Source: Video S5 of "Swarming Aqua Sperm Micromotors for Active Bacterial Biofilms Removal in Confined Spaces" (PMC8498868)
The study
The authors take sperm from the testes of North African catfish (Clarias gariepinus), call them "Aqua Sperm micromotors", and test what they do to biofilms of three bacteria (Pseudomonas aeruginosa, Staphylococcus aureus, Enterococcus faecalis) in Petri dishes and in silicone tubing. Water is added to activate the sperm.

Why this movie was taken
It is part of a test of how storage time affects the sperm. Two panels are shown side by side, both P. aeruginosa biofilm treated with sperm stored at 4 °C: left, day 2 of storage; right, day 9. No fluorescent marker is mentioned for the movies; they were recorded on an inverted microscope with a 100X objective, and colour or brightness differences between panels have no stated meaning. Sperm heads are stated to be roughly 1.5 to 1.9 µm and P. aeruginosa cells about 1.3 µm. Scale bar 20 µm in each panel. No clock is printed, and the frame interval and moment of water addition are not stated.

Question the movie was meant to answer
How do sperm stored for 2 or 9 days behave on a P. aeruginosa biofilm, and does the biofilm's appearance change in either panel?

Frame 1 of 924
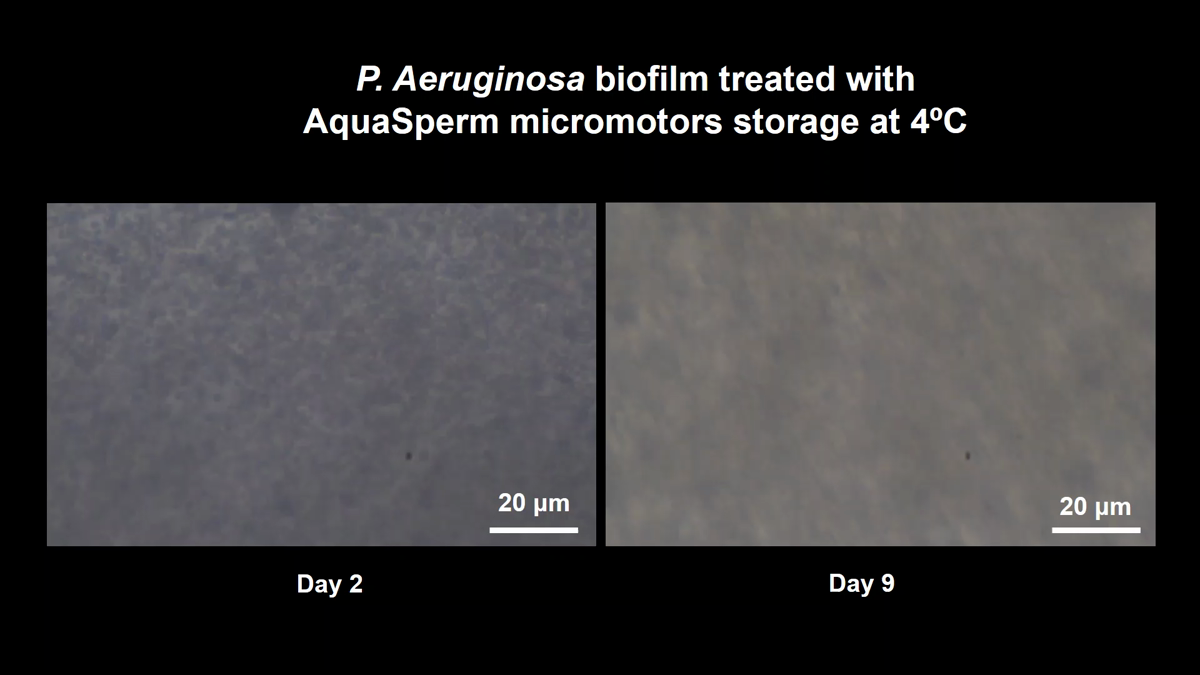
The system pairs a sessile bacterial community with a swimming cell. In a biofilm, *P. aeruginosa* rods are held together by a self-made matrix of polysaccharides, proteins and extracellular DNA, which anchors them and resists mechanical removal. Catfish sperm are quiescent in the testis. In freshwater fishes, the drop in osmolality on contact with water triggers ion fluxes that switch on the flagellar dyneins, and the tail then beats on a limited ATP store, usually only for a minute or so. Cold storage slows metabolism, but ageing sperm still tend to lose ATP and membrane integrity. The experiment therefore asks whether sperm kept for 2 or 9 days can still swim, and whether their beating tails disturb the matrix.

At the start, the day 2 panel shows a continuous, finely mottled layer without clear gaps, consistent with packed bacteria and matrix. The day 9 layer is smoother and lacks cell-scale detail, probably because it is out of focus, so it cannot be read as a different biofilm structure. I cannot identify a sperm head or tail in either panel; the dark speck sits at the same place in both, so it is probably on the optics. Motility and activation cannot be judged from one still.

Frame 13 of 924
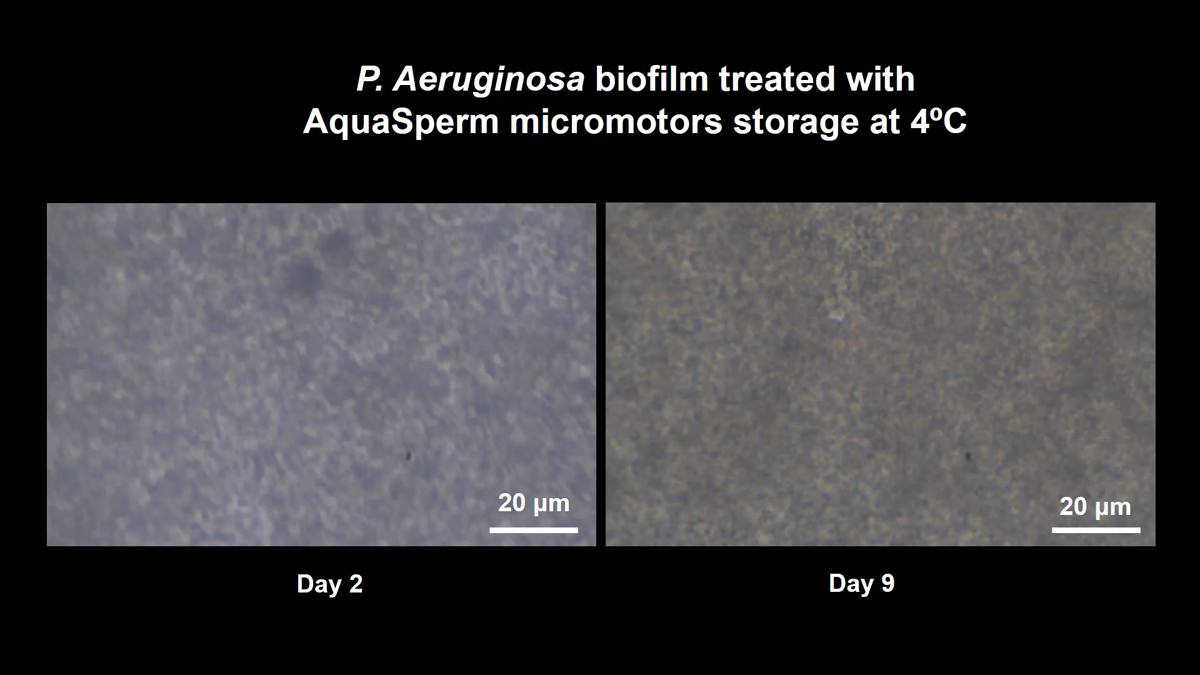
Neither biofilm shows disruption yet, and no sperm can be identified swimming. In the day 9 panel, the blur resolves into a dense, granular, gap-free layer. A brighter irregular cluster stays in nearly the same place as it sharpens, so this is focus reaching an anchored community of packed bacteria and matrix, not the biofilm reorganising. This supports the earlier reading that its smoothness was defocus.

The day 2 layer changes abruptly: it brightens, smears along one direction, then regains its mottled texture. Two soft dark bodies appear and shift together by several micrometres along that same direction, keeping their spacing. Independently beating sperm would follow separate paths, so this common displacement fits a stage or focus adjustment, or perhaps bulk flow from added liquid. The bodies look several times wider than a sperm head, though defocus enlarges them. They could be cell clumps or debris above or below the layer. Sperm activation remains undetermined in both panels.

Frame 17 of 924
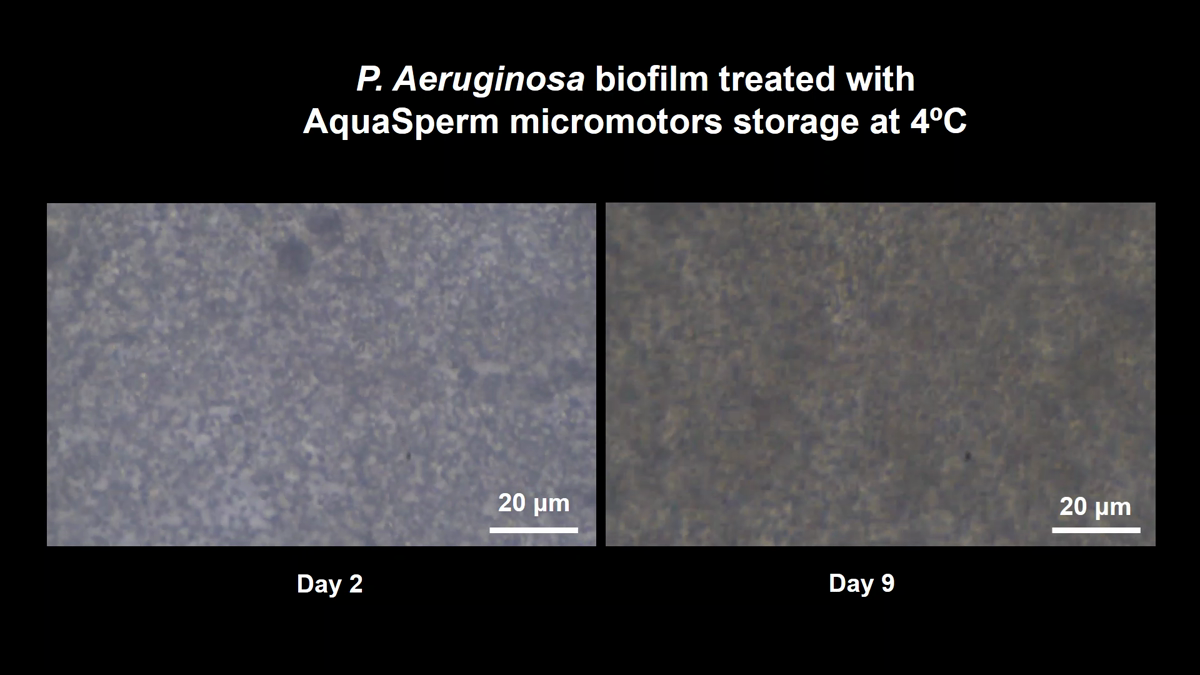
Both biofilms remain intact, continuous layers, and no swimming sperm can be identified yet. The day 2 layer resolves into fine, gap-free grains, some close to the stated size of a *P. aeruginosa* cell, so they are probably packed bacteria and matrix coming into focus. A matrix being broken up should instead open gaps or release clumps, and neither appears.

The two dark bodies over the day 2 layer travel together by about another 5 µm, keeping nearly the same spacing. This again favours passive transport or a stage shift over flagellar swimming, in which each cell would steer separately.

The day 9 layer dims and its granules soften, but its irregular cluster fades in place without being carried off. Loss of focus explains this better than dispersal of anchored bacteria. Nothing here yet separates the two storage ages: unactivated sperm, sperm outside the focal plane and sperm hidden against the granular biofilm all remain possible.

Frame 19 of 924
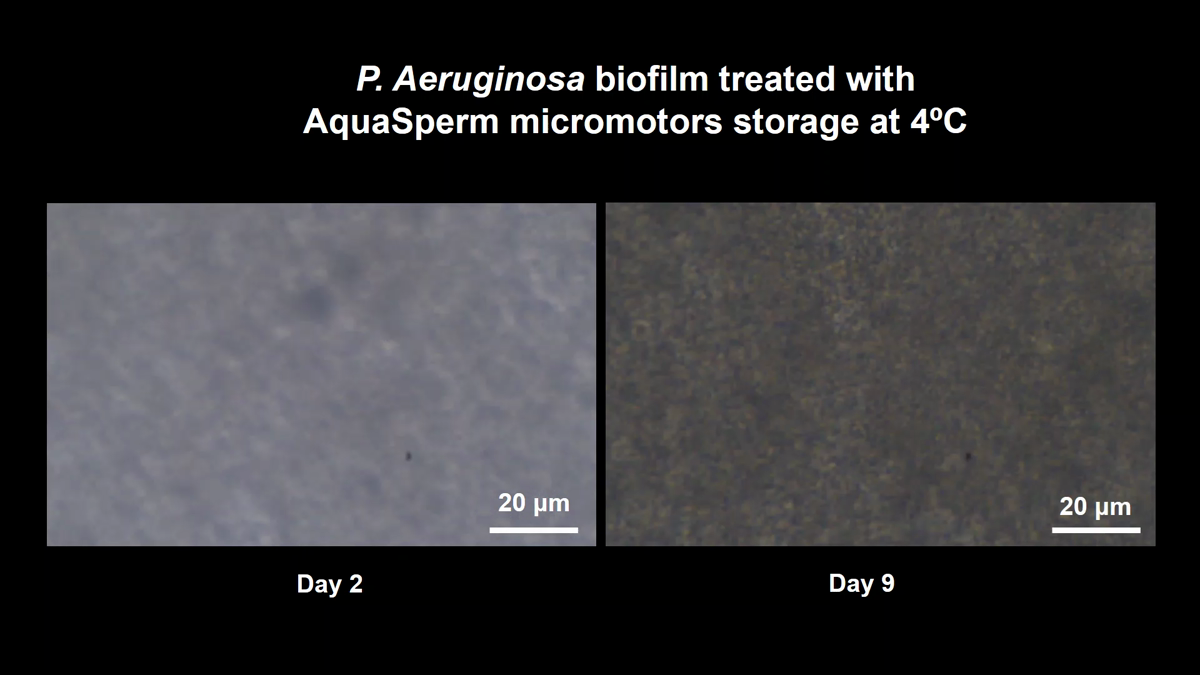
Neither biofilm shows a biological change over these two frames, and sperm activity is still not detectable. In the day 2 panel, the packed bacteria lose their grain across the whole field at once. Matrix breakdown would more likely start in patches and leave gaps or loose clumps, so this is a focus change rather than dispersal.

The two dark bodies stay visible while the bacterial grain blurs, so they probably lie at a different height from that layer. They move together by roughly 10 µm with almost unchanged spacing, but this time back the way they came instead of onward. A current or two swimming cells would have to reverse together at the very moment focus is lost; an operator moving the stage or objective would do both at once, so flow now looks less likely.

In the day 9 panel, the bacterial layer regains fine granules and its irregular cluster is still in place, which supports the earlier view that its fading was defocus. That community remains anchored and gap-free, although the image is darker overall.

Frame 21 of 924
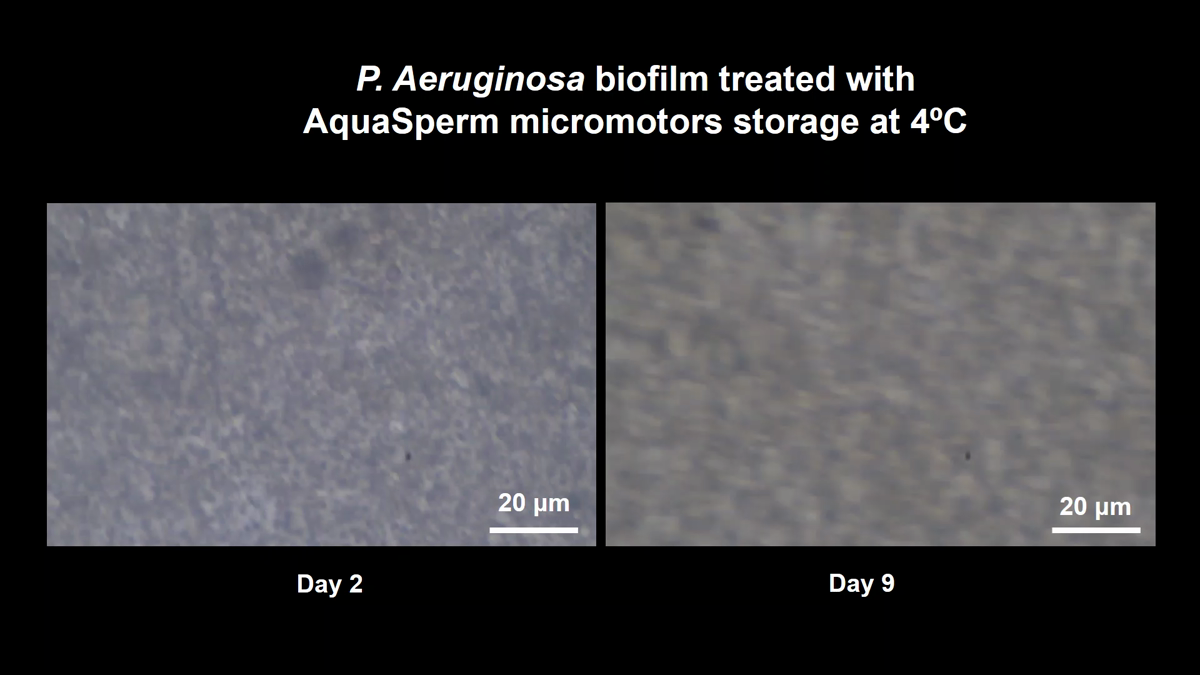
Neither biofilm shows disruption that can be assigned to sperm, and no head or beating tail can be identified. The day 2 bacteria regain their fine, gap-free grain, so the packed layer survived its brief blur, which supports defocus over matrix breakdown. The two dark bodies reverse again and return together by roughly 7 µm with similar spacing as the bacteria sharpen. Back-and-forth travel that follows the loss and recovery of focus points to handling of the microscope rather than to flow or swimming.

The day 9 community abruptly becomes brighter and coarse, with its texture drawn out along one direction across the whole field. Flagellar beating would be expected to disturb the matrix locally, around individual cells; a change this uniform and sudden fits lateral movement with refocusing, though liquid flow or the layer sliding as a sheet cannot be excluded. The irregular cluster can no longer be followed, so its continued anchorage is unconfirmed. A soft dark body now lies near the panel's edge, too blurred to call a sperm.

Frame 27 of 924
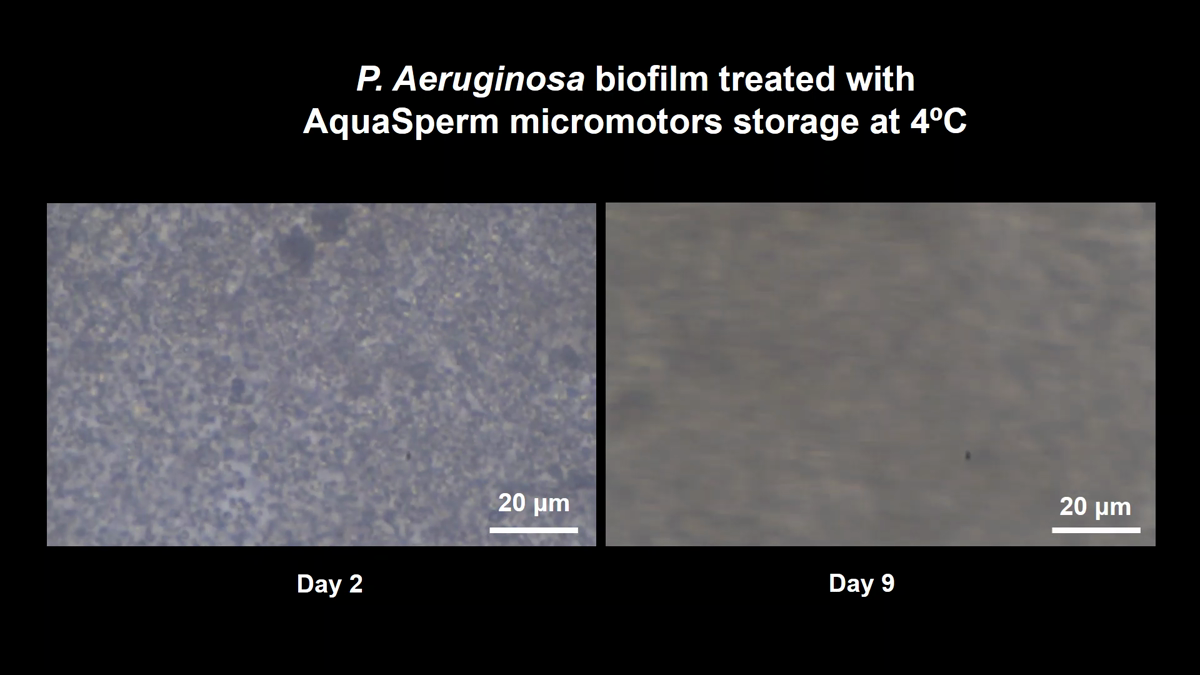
The day 2 biofilm remains a continuous bacterial layer, and no sperm can be recognised swimming. Its packed cells and matrix sharpen into fine, near-bacterium-sized grains without the gaps or loose clumps that detachment should leave. The two dark bodies shift together by about 5 µm, then stop. A smaller dark body, about 3 µm across and newly distinct within the layer, holds still at the same time. Shared stopping fits a stage movement ending, or carriage by flow that ceases, better than flagellar propulsion. The bodies also gain definition as the grain sharpens, which weakens my earlier inference that they lie at another height; they may be clumps on or within the biofilm.

The day 9 layer briefly regains coarse grain, then abruptly becomes smooth and streaked along one direction, with faint mottling returning. Movement and defocus explain this field-wide, partly reversible loss better than dispersal, but blur prevents judging its integrity. Storage effects on motility remain unresolved.

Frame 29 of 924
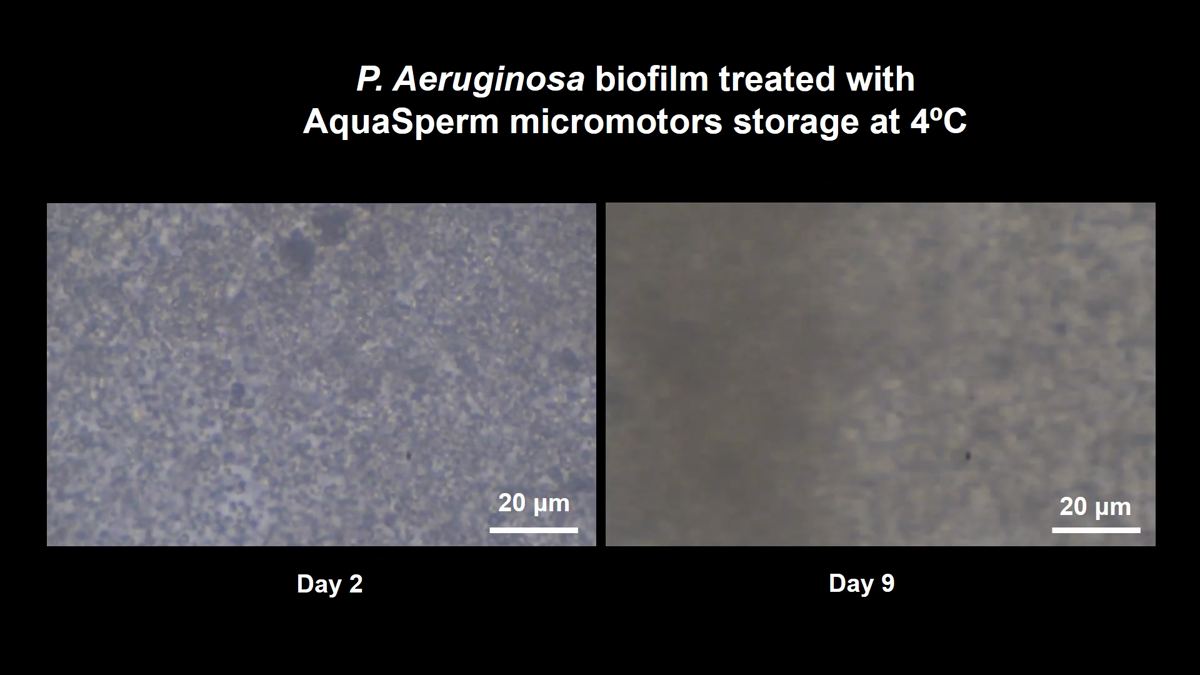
The day 9 bacterial community now looks uneven rather than uniform: a dark, featureless zone about 50 µm wide lies beside a layer that has regained coarse grain. The grain returns within a frame or two on one side, still slightly drawn out along the earlier streak direction, so a different part of the biofilm has probably moved into view while focus was being found. The dark zone could be a thicker mound of cells and matrix, or a large clump lying above the layer, blocking light. A patch cleared by sperm should usually let more light through and show a margin of loosened cells, so its darkness argues against clearing. Uneven focus or shadowing could also contribute.

The day 2 biofilm does not visibly change. Its grain remains continuous, and the two large dark bodies and the smaller one hold their places, which favours clumps attached to or embedded in the matrix over swimming cells. Neither panel yet shows a recognisable sperm.

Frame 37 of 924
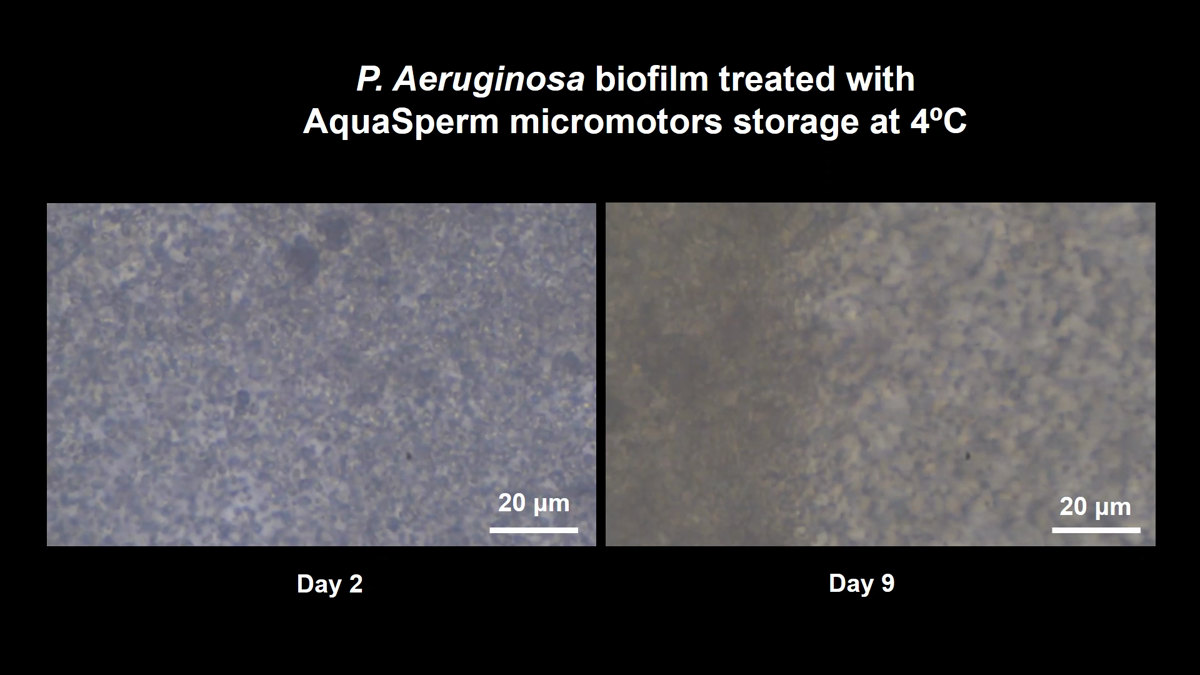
The day 9 biofilm now resolves into two neighbouring textures. The dark zone gains fine grain as the streaking fades, so it is probably a thicker, more densely packed mound of cells and matrix; my earlier "featureless" description reflected blur, and a separate clump floating above the layer is now less likely. Beside it, dark clusters link into a coarse mesh with paler spaces a few micrometres across, probably a thinner or more open part of the community. The spaces emerge as detail returns and the border stays in nearly the same place, so the frames do not show sperm opening them. Whether they predate treatment is unknown.

The day 2 biofilm stays gap-free. Its two large bodies and the smaller one shift together by about 2 µm while keeping their spacing, consistent with clumps held in the layer during a slight stage drift. No sperm head or beating tail is recognisable in either panel, so motility after storage remains undetermined.

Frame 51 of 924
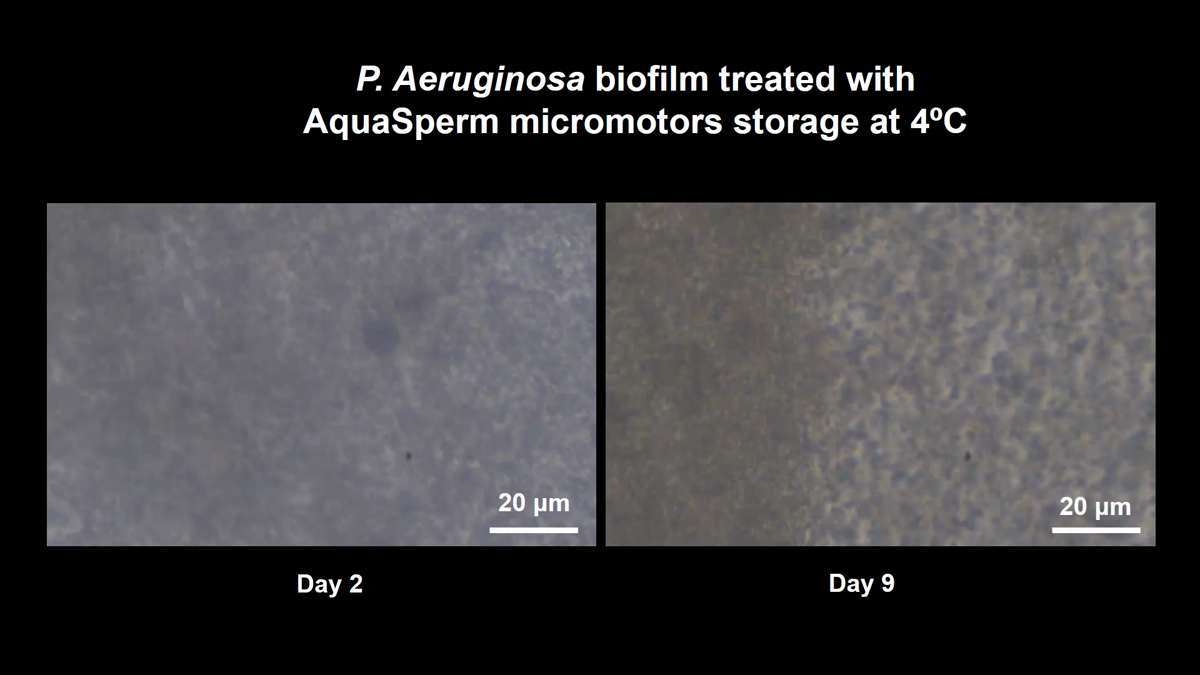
Neither biofilm shows change that can be assigned to sperm, and still no sperm head or beating tail is recognisable. The day 2 bacterial layer keeps its gap-free grain for most of the interval, then abruptly blurs as the two large bodies are displaced together by nearly 30 µm and come back about 4 µm, with roughly the same spacing. A shared jump and partial reversal fits a stage adjustment better than swimming, though a brief surge of liquid is possible. The smooth, darker area now filling much of the field is probably a neighbouring, perhaps thicker, region out of focus. The smaller body cannot be followed through the blur.

The day 9 community keeps its border between dense mound and open mesh nearly in place, so little of it has moved sideways. Its dark clusters become coarser and more contrasted, probably as another depth comes into focus; individual clusters cannot be matched reliably, so local rearrangement by bacteria or hidden sperm remains possible. Storage effects on motility remain unresolved.

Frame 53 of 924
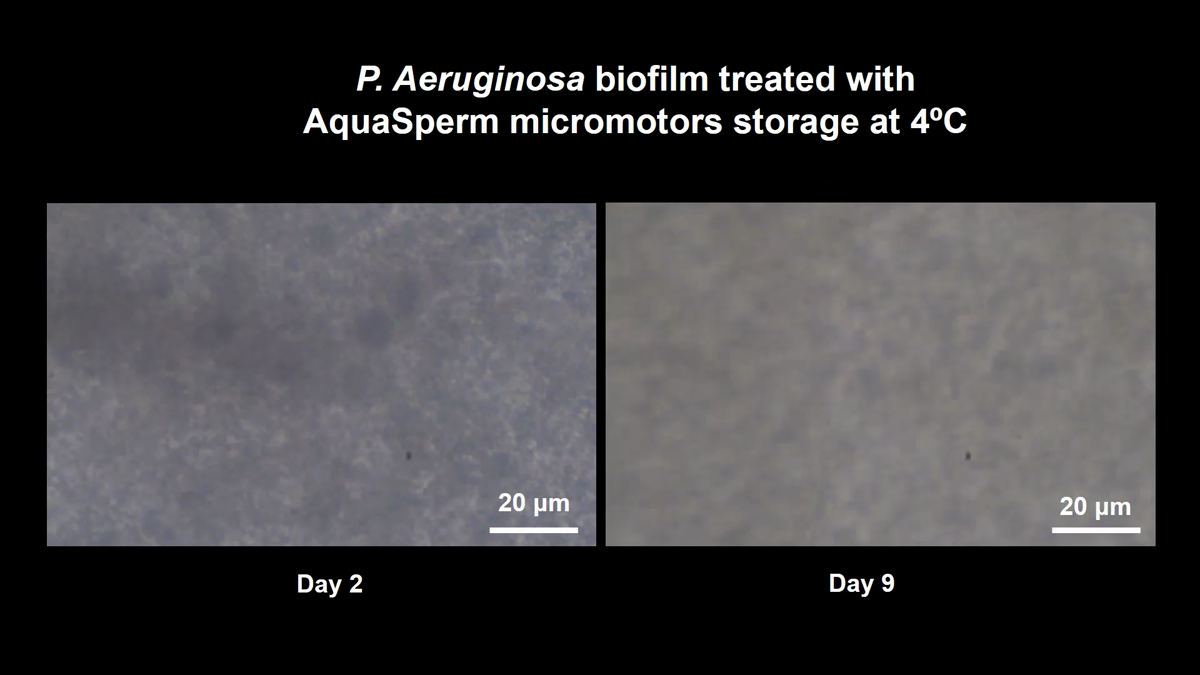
Neither biofilm shows disruption that can be attributed to sperm, and no head or beating tail is recognisable. In the day 9 panel, the border between dense mound and open mesh vanishes within a single frame, leaving a brighter, nearly even field with faint mottling. A matrix-bound community should not disperse that fast without leaving fragments or a torn margin. Blur alone should also leave a trace of a dark zone about 50 µm wide, so the view has probably both moved and lost focus, or the recording was cut.

The day 2 bacteria regain gap-free grain across most of the field, so the smooth area I called a neighbouring, perhaps thicker, region was mostly defocus. A diffuse dark band, roughly 60 µm long, now stands out beside the two large bodies, which shift together by only about 3 µm. It could be a thicker fold of biofilm or a cell aggregate at another height; whether it contains sperm cannot be told.

